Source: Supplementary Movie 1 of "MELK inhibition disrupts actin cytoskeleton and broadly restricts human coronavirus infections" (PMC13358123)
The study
The authors work mainly in Huh7 cells, a human liver cancer line that several human coronaviruses can infect. They test what the kinase MELK and its small-molecule inhibitor OTSSP167 do in infection and in the cell's actin cytoskeleton.

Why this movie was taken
It is the vehicle control for live imaging of actin. The cells received DMSO only, with no inhibitor; a separate movie shows inhibitor-treated cells. Cells were incubated for 4 h with SiR-actin (100 nM), a fluorogenic probe for filamentous actin, shown in red; nothing else is labelled. Single panel, confocal microscope, 63x oil objective. The printed clock runs from 0 to 2 h 59 min 34 s. The methods give one image every 2 min for 3 h, but this file holds only about 46 distinct images, so its steps are probably nearer 4 min. Scale bar 10 µm.

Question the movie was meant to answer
How do the actin filaments of vehicle-treated cells behave over about three hours, in arrangement, length and brightness?

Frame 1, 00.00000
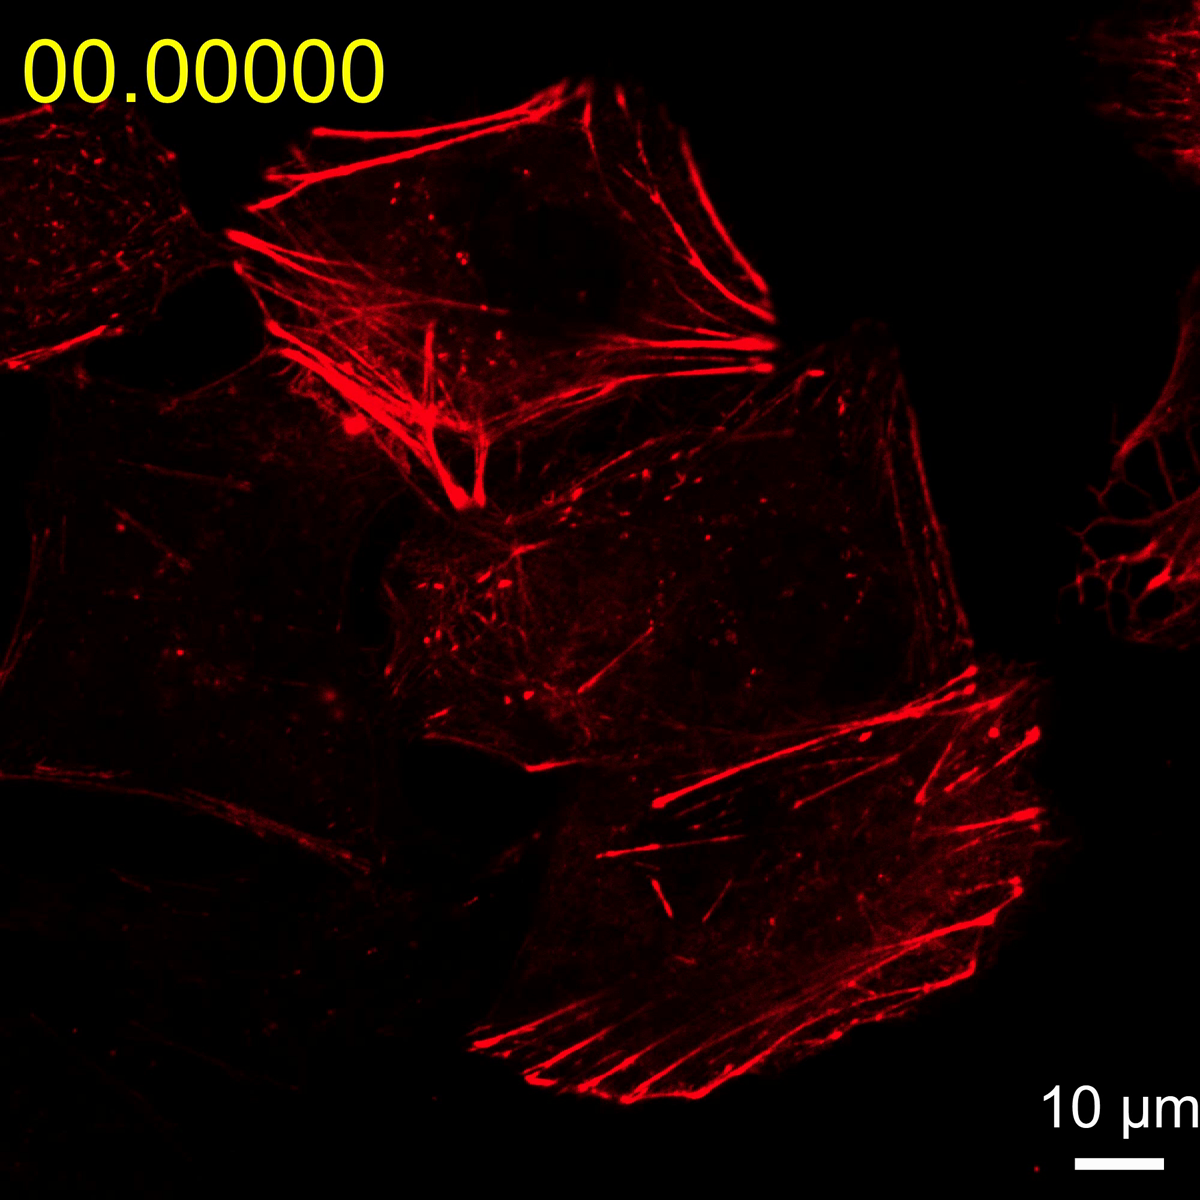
These Huh7 cells build their shape from actin filaments, which SiR-actin reports as assembled polymer. In adherent cells generally, cross-linkers and myosin II gather filaments into contractile stress fibres whose ends are anchored at focal adhesions or cell-cell junctions, while a finer cortical mesh supports the membrane. Filaments turn over within these bundles, so a bundle lasts only while assembly, tension and anchorage balance loss. Inhibiting MELK is the perturbation tested elsewhere; these DMSO-only cells give the baseline for it. SiR-actin derives from jasplakinolide and can itself slow turnover, a caveat for any stability seen here.

At the start, the cells are spread and apparently under tension. The uppermost cell of the cluster carries thick bundles along inwardly curved edges, converging on its corners, as expected where contractile cables pull between a few anchorage points. The lowest well-labelled cell instead sends many roughly parallel fibres to its free margin, ending in bright tips that are probably focal adhesions, though no adhesion marker confirms this. The cell between them has thinner fibres and many short rods and puncta, possibly endocytic or cortical actin patches. A separate neighbour has a branched, finger-like border, either protrusions or retraction fibres. Neighbours differ strongly in filament content, so each must be judged against its own start.

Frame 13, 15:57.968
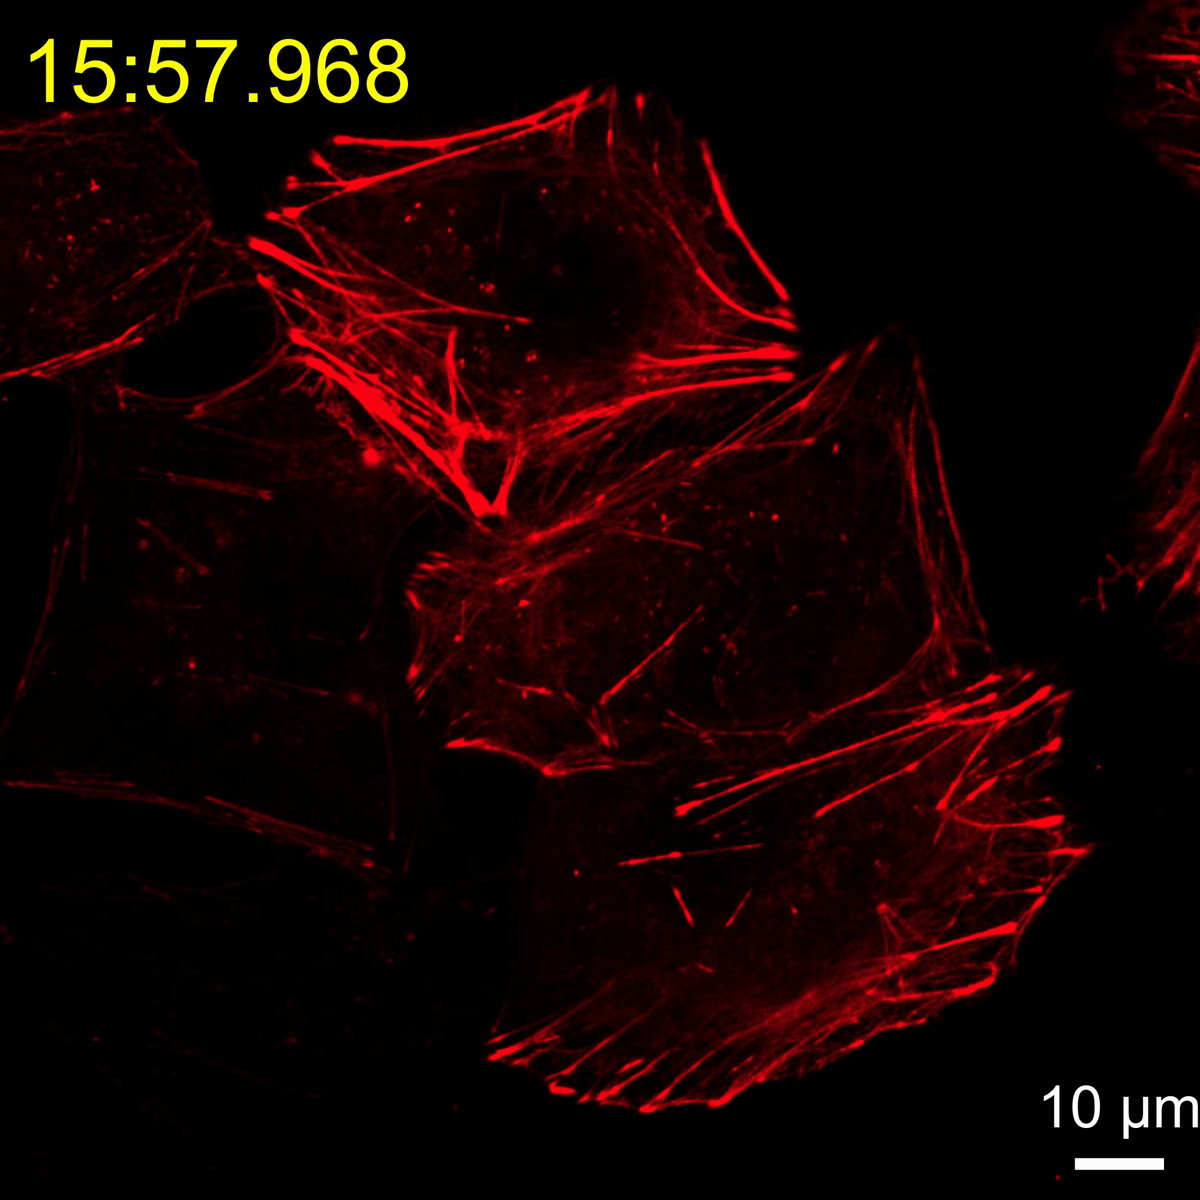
The middle cell is shifting its visible actin from short pieces into longer, aligned bundles. Its rods and puncta thin out mainly in the first eight minutes, while fibres become continuous along its border with the uppermost cell, toward its upper corner, and along its opposite edge. Probably filaments are being assembled and gathered by myosin along lines of tension. The far-left cell changes similarly, however, and the whole field drifts fastest in these minutes, so the focus settling toward the basal surface could explain part of the lost puncta and gained fibres.

The uppermost cell keeps its main cables and corner anchorages, showing that thick bundles outlast this interval even as finer fibres rearrange. The lowest cell holds its isolated central rods in place but remodels its free margin, where one fibre tip now ends in a sharp point and bundle ends have regrouped. The separate neighbour loses most of its branched fingers, leaving straighter fibres; the fingers may have been retraction fibres that were withdrawn, or thin protrusions that left the focal plane. Untreated actin is therefore dynamic, without general loss of filaments.

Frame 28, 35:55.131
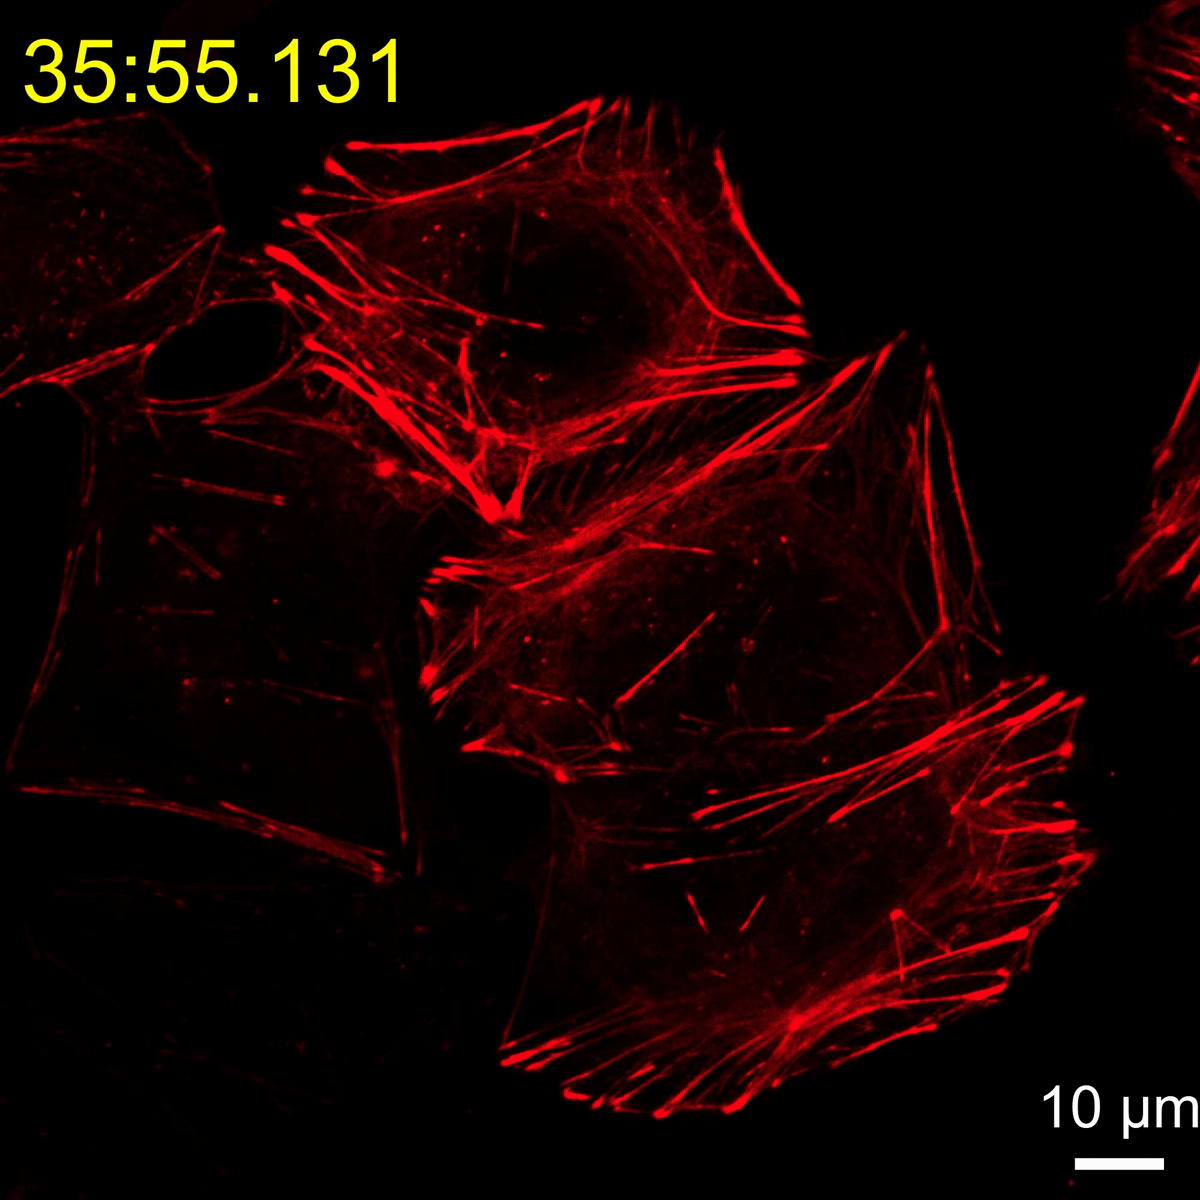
The middle cell keeps consolidating its actin into a contractile-looking edge. The cable facing the uppermost cell gradually becomes thicker and more continuous, reaching its upper corner, while fine strands form a comb across the border between the two cells. Probably myosin is packing filaments along this tense margin; the strands could be retraction fibres or junction-linked bundles, which actin labelling alone cannot separate.

The lowest cell reorganises its broad free margin differently: from about 24 minutes, fibres converge on a bright node inside the edge, suggesting crosslinking or local contraction. It also gains a thin cable along its opposite border. Its isolated central rods stay sharp and in place, making focus drift a weaker explanation for these changes.

The uppermost cell retains its main cables, but the bundles at its lower corner thin and separate slightly as a finer meshwork gathers around its dark, probably nuclear, region. SiR-actin signal rises by about a quarter over the middle cell but only about 5% over the uppermost, so the middle cell probably adds filament as well as regrouping it, although probe loading could contribute.

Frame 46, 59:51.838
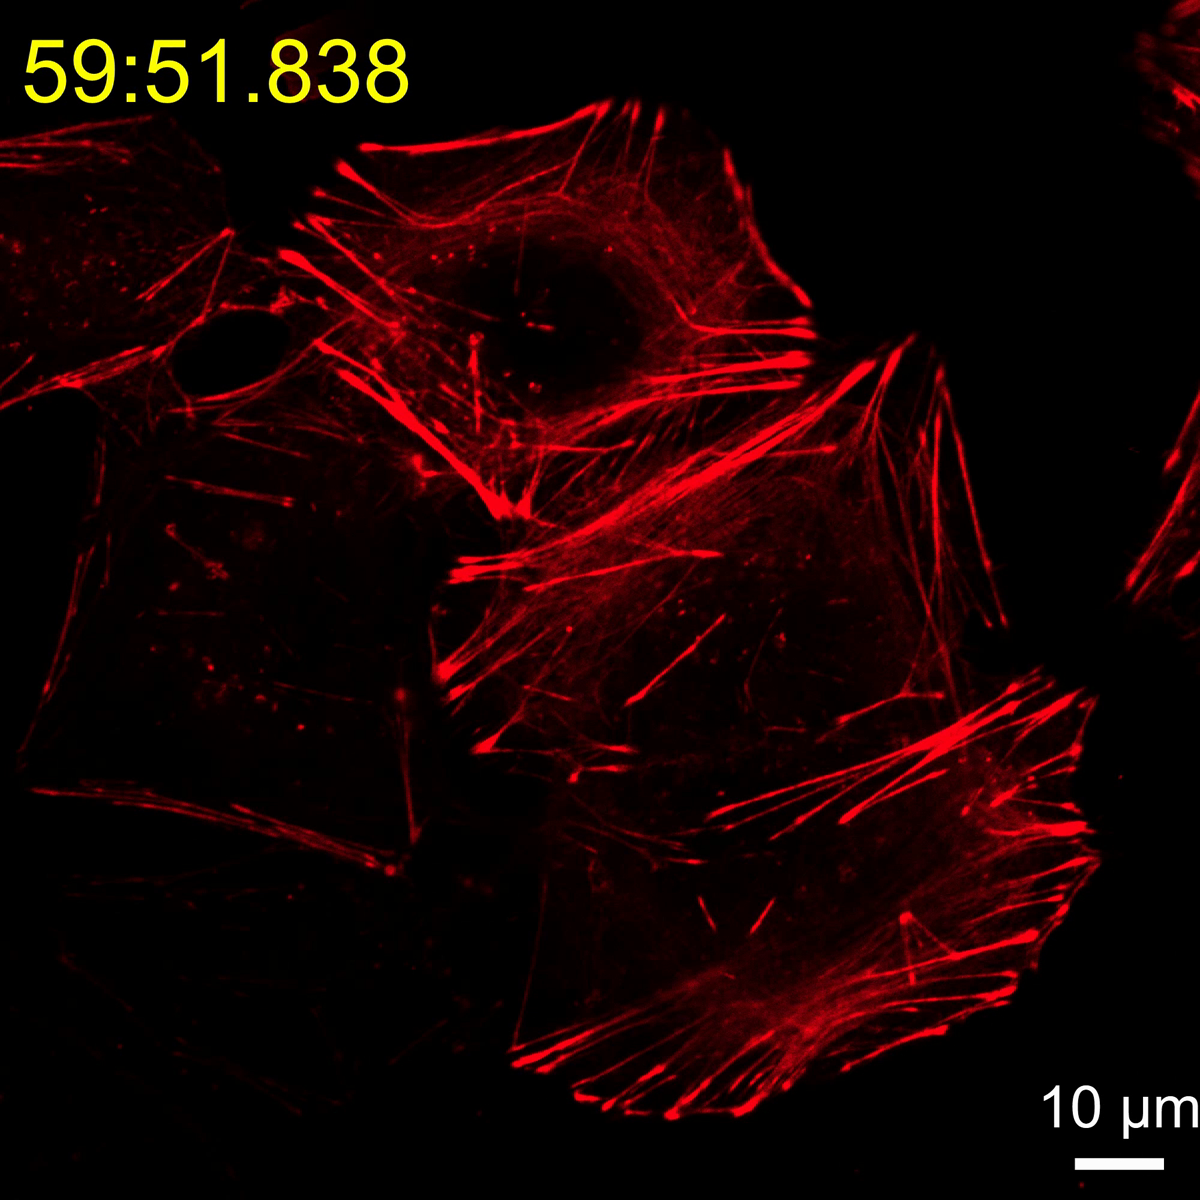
The middle cell carries bundling further, while the uppermost cell begins to thin its edge cables as a finer network builds up inside; SiR-actin cannot show whether the same filaments moved. In the middle cell, strands facing the uppermost cell draw into a thicker, straighter set of parallel bundles, and a neighbouring fibre separates into a straight rod with a bright tip, probably at an adhesion. This gradual consolidation fits myosin-driven alignment along a persistent line of tension.

The uppermost cell keeps its corner anchorages, but its cable along the free right side thins and a bent inner bundle weakens. Fine filaments gather into arcs around the dark, probably nuclear, region, and the rod crossing that region shortens to fragments. Near its lower edge, a tipped fibre already present at 36 minutes stands clear of the meshwork by about 44 minutes.

In the lowest cell, the bright node spreads into a broader meshwork, so the earlier convergence was transient. One long central rod is lost, and fine fibres from the upper left border now end near its former place; the two short rods persist. SiR-actin has therefore not frozen these filaments.

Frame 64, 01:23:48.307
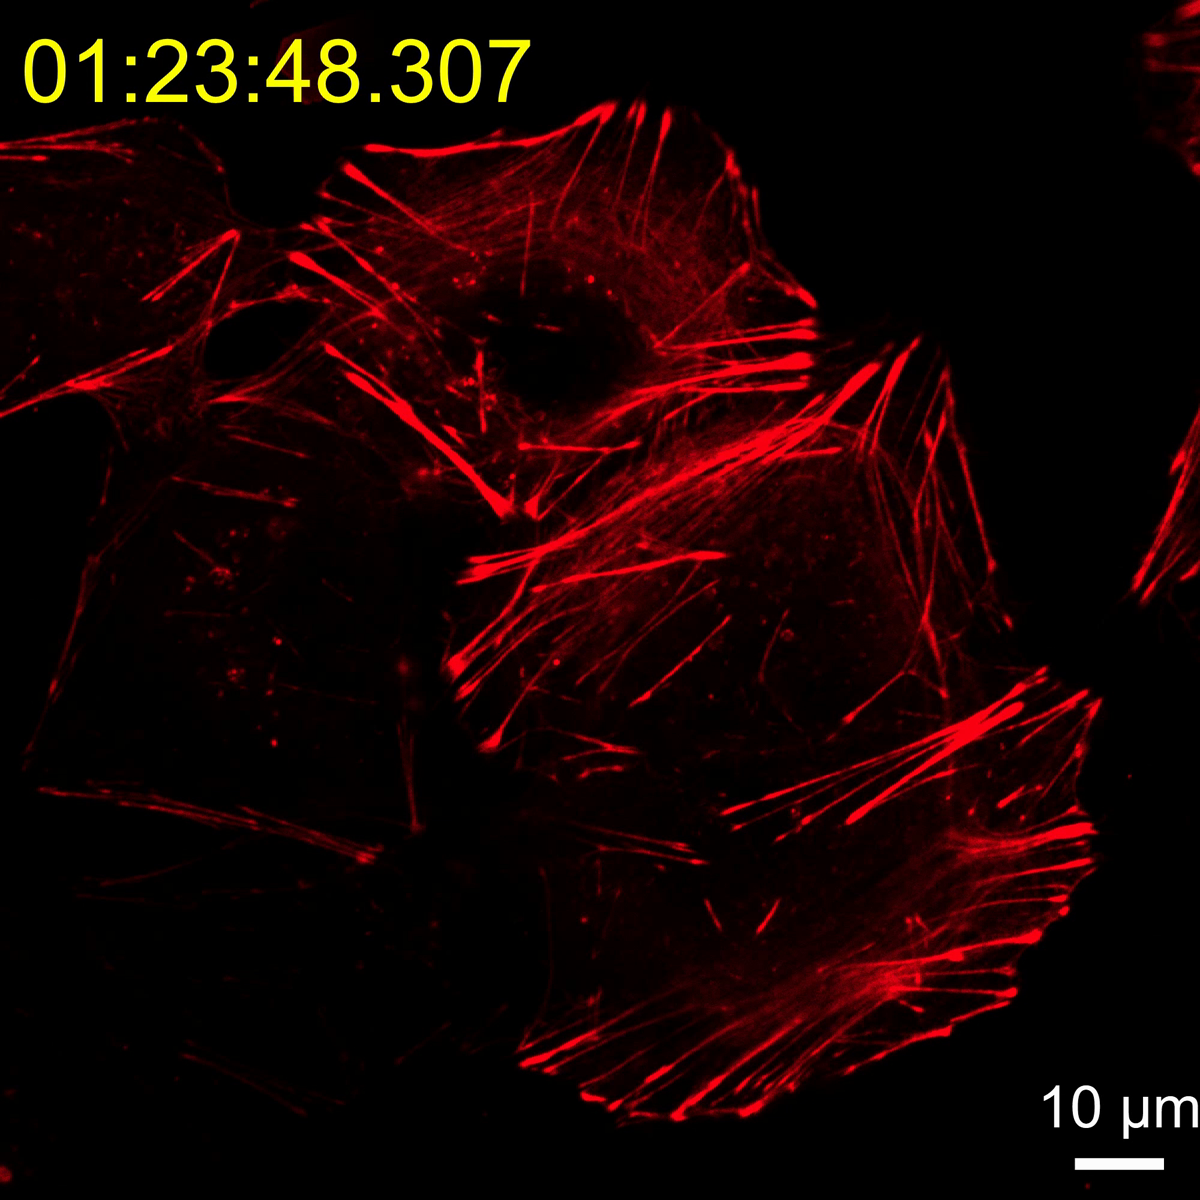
The uppermost cell is now taking apart its curved inner bundles and keeping straight, anchored ones, which suggests that filaments survive best where they carry tension. Its arc above the dark, probably nuclear, region loosens into many fine parallel filaments, while the short fibres from its top edge extend inward. The kinked bundle on its right loses its inner limb by about 1 h 12 min, and a straight rod now angles from that point toward the edge. The edge cable there frays, and the cable facing the left neighbour thins, though its end anchors hold.

The middle cell keeps its main cable and adds fine parallel strands beneath it; its lower-left fibres lengthen and meet that cable, probably by myosin-driven alignment. The lowest cell again gathers filaments behind its free margin, but loses its tipped inner node and much of its thin opposite-border cable. Its two short rods persist. The control cells therefore remodel selectively, with no collapse of long fibres.

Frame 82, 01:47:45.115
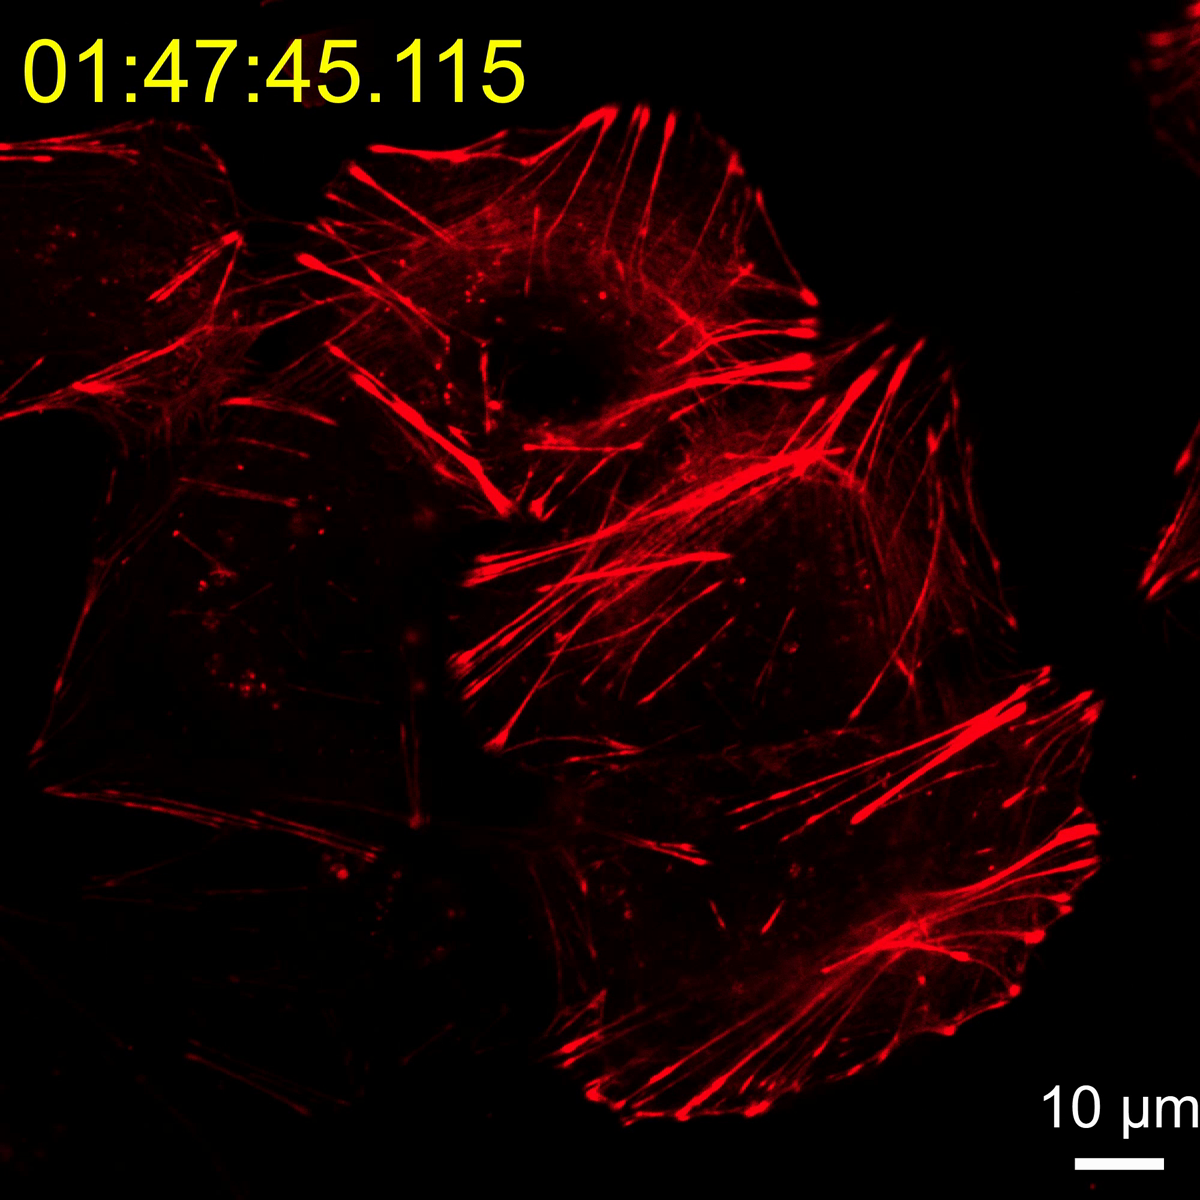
The lowest cell is now drawing its fibres inward onto a shared focus, probably through myosin contraction. The convergence point near its upper free margin moves deeper into the cell, mostly after about 1 h 32 min, and merges with the filaments gathered below. Most margin tips hold their places, but over the same minutes the lower left corner slides about 4 µm inward, as if its adhesions yielded to that pull. Fine fibres appear along its left border, and the two short rods persist, the left one shorter and fainter.

The middle cell keeps its main cable but links it, at the upper corner, to a bent bundle turning down around its dark, probably nuclear, region. On its right side, separate pieces become one long curved fibre, suggesting that bundles can grow by joining.

In the uppermost cell, the top edge cable thins and kinks midway. The gap beside its left neighbours shrinks from about 66 to 25 µm² while its actin rim breaks up into oblique parallel filaments, so cells spreading into it explain the closure better than a contracting rim. The control cells thus still rearrange long bundles without net loss.

